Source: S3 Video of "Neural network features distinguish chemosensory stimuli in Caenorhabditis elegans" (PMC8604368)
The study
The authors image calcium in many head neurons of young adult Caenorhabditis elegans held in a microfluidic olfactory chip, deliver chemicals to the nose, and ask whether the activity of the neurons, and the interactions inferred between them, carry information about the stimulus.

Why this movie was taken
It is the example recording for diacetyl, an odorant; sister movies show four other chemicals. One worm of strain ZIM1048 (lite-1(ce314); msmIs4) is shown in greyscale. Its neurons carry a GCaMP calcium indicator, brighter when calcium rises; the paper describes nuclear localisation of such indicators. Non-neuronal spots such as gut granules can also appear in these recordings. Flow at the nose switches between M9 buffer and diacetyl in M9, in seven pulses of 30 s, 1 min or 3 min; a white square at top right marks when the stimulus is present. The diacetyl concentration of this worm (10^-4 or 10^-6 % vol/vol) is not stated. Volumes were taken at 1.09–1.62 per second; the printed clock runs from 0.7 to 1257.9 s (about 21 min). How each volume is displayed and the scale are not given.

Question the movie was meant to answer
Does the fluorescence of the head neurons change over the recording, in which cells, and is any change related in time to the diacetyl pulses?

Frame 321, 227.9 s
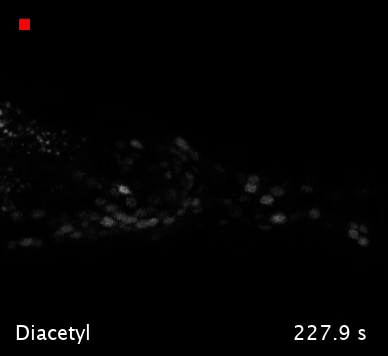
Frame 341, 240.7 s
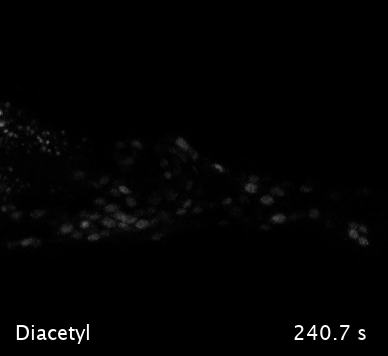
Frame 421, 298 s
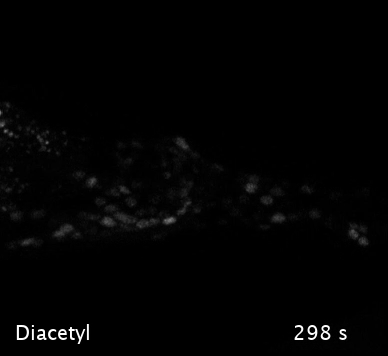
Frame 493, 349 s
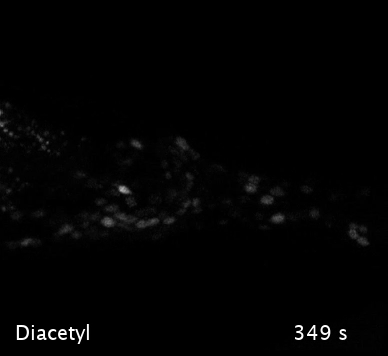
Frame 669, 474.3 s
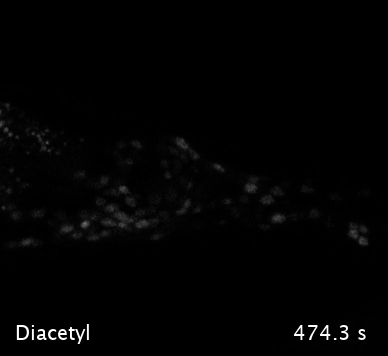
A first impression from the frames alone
A pair of neurons flares at six exits or attempted exits from the front-active state, sometimes after a rise beforehand. Seen: flares near 230, 355, 380, 463, 617 and 639 s come as the front crowded cells fall, with the opposite-edge partner rising too (clear at 227.9, 349, 359.6 and 614.4 s). The inside nucleus is already raised at 215.2 s, before the 217-228 s switch, and stays raised at 395.7 and 431.8 s between flares. Three flares accompany attempts that reverse, so the cell marks the attempt rather than its success. It does not flare at the 1183 or 1215 s drops, so there is more than one route out. Known: in immobilised worms distinct neurons are active at the end of the reversal state and during turns. Matching this pair to any of them is a guess.

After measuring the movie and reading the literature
Paired neurons flare as backward-like state ends
In one held worm, two neurons that behave almost identically flared at all six moments when a backward-like brain state ended or briefly tried to end with opposing cells switching on, and at neither of two later moments when those cells stayed off, which fits turning neurons already described.

What cannot be tested comes first: the cells are unidentified, nothing was silenced, the worm could not move, and the pattern was picked before it was measured. Cell names and cause are therefore inference.

What is seen is clear. A front group of nuclei stays bright for tens of seconds in bouts, opposed by cells such as (84,225) and (219,167), resembling the known reversal and forward command states of immobilised worms. Two nuclei, X and Y, correlate at 0.95. X has six peaks in 21 minutes, 6 of 6 as the front group falls, and no circular shift matches this. Drift, saturation, repeats and neighbour bleed are excluded. No flare sits at an odour onset.

The rise beforehand is real in 3 of 4 long flare bouts, starting 19-26 s ahead. The fourth goes the opposite way. Pooled prediction (AUC 0.79, p = 0.011) weakens to p about 0.1 when one of two bouts is removed, and Y's AUC is only 0.57 when the late bouts are included. It is a suggestion, not an established forecast. Whether X leads the fall is unresolved: one front cell, V92, falls in the same frame in 4 of 6.

Three of the six exits reversed, with flares as large (114, 127, 79 against 88, 95, 97), too few to compare formally. Cell (84,225) rose at 6 of 6; (219,167) followed soon after 3 of 3 completed and 0 of 3 aborted exits. At two late falls X and (84,225) both stayed silent (6/6 v 0/2, p = 0.036, post hoc).

In the NaCl worm one cell flares at 4 of 9 exits, all early, two of them aborted; forward-type recruitment took 2.6-3.1 s after those and 4.9 s or longer, or failed, after the four others timed. No partner was found, and another cell tracked exits more often. Flareless exits are late in both worms, so time and route are confounded. Isoamyl alcohol showed no such cell; benzaldehyde is a poor test and 2-nonanone was not testable.

The nearest work, Wang 2020 (PMC7338056), reports RIV rising before reversal-turn and quiescent in reversal-forward transitions, with RIV helping to end reversals. SAA and SMDV remain possible. Population state already predicts the end of backing up to 30 s ahead. The source paper's text and the figures seen do not analyse exits; S7C, which should plot this worm, would not display.

So this is a new case of a known kind. What may be new is narrow: full discharge in spontaneous exits that are then reversed, in 3 events here and 2 in a second worm. NeuroPAL and RIV silencing would decide.

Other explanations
1) SAA or SMDV instead of RIV (about 0.3 overall). For: SAAV ramps in reversals; SMDV is active in ventral turns (PMC13246447). Against SAA: its activity falls as the turn begins, while X peaks at the exit. Cell (189,177) looks more like an SMD-type oscillator (by eye).
2) Passive rebound when reversal cells fall (about 0.15). Against: early rise in 3 of 4 long flare bouts; full fall at 1217.6 s without a flare. For: at 2.1 s sampling V92 falls in the same frame as X's rise in 4 of 6, so order cannot exclude it.
3) Early-recording effect: no flares after 640 s here or 205 s in the NaCl worm; fatigue, arousal or bleaching could explain the flareless exits. Not excluded (about 0.4 as a contributor). X's rest stays about 31 after 680 s, against simple bleaching, but the NaCl cell's median fell from 17 to 13, which favours it.
4) Odour response: flares fall in odour (230 s) and buffer (five); none at an onset. Unlikely, not tested statistically.
5) Drift, bleed, repeats, saturation: excluded.

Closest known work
Nearest: PMC7338056 (opened by passages), Wang 2020. Same: RIV rises just before the turn in reversal-turn and stays largely quiescent in reversal-forward transitions; threshold model in which RIV ends the reversal; inhibiting RIV/SAA/SMB prolongs reversals. Differs: identified cells, mostly moving or stimulated worms; aborted spontaneous exits not in the passages read.
PMC13246447 (passages): SAA and RMD ramp in reversals; SMDV, RMDV, RIV at turns; several classes help end reversals. Freely moving, identified.
PMC6624016 (passages): population state in immobilised worms predicts the end of backing up to 30 s ahead; uses AVA, AVE, RIM, not a flaring pair.
PMC7014571 (passages): SMD oscillations within command states persist, slower, when immobilised.
PMC10617738 (passages): RIV/SMB/SAA suppress evoked reversals during turns; a worm aborts its turn when AVA is driven.
PMC13661047 (passages): AVA, RME, SMDD, SMDV clusters in chip-held worms.
Kato 2015: cited through these, not opened.
Left as possibly new: full flares in spontaneous exits that reverse.

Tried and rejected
Random timing: rejected. Drift, repeats, saturation, bleed: rejected. Came out against the reading: steady ramp before every exit (opposite in 387-462 s); robust prediction (p about 0.1 when the 228 or 617 s bout is dropped; Y AUC 0.57 over eight bouts); X leading every front cell (V92 level in 4 of 6); flare as a mark of any (84,225) rise (none near 70 s); repeat in isoamyl alcohol (none found). In the NaCl worm the best exit-locked cell was another, (151,106), at 9 of 10 crossings including flareless exits. Flare size by outcome: 3 v 3, not testable. Cell (189,177) as exit predictor: AUC 0.51. 2-nonanone analysis discarded. First pulse detection read the wrong rows and was redone. Not possible here: cell identification, silencing.

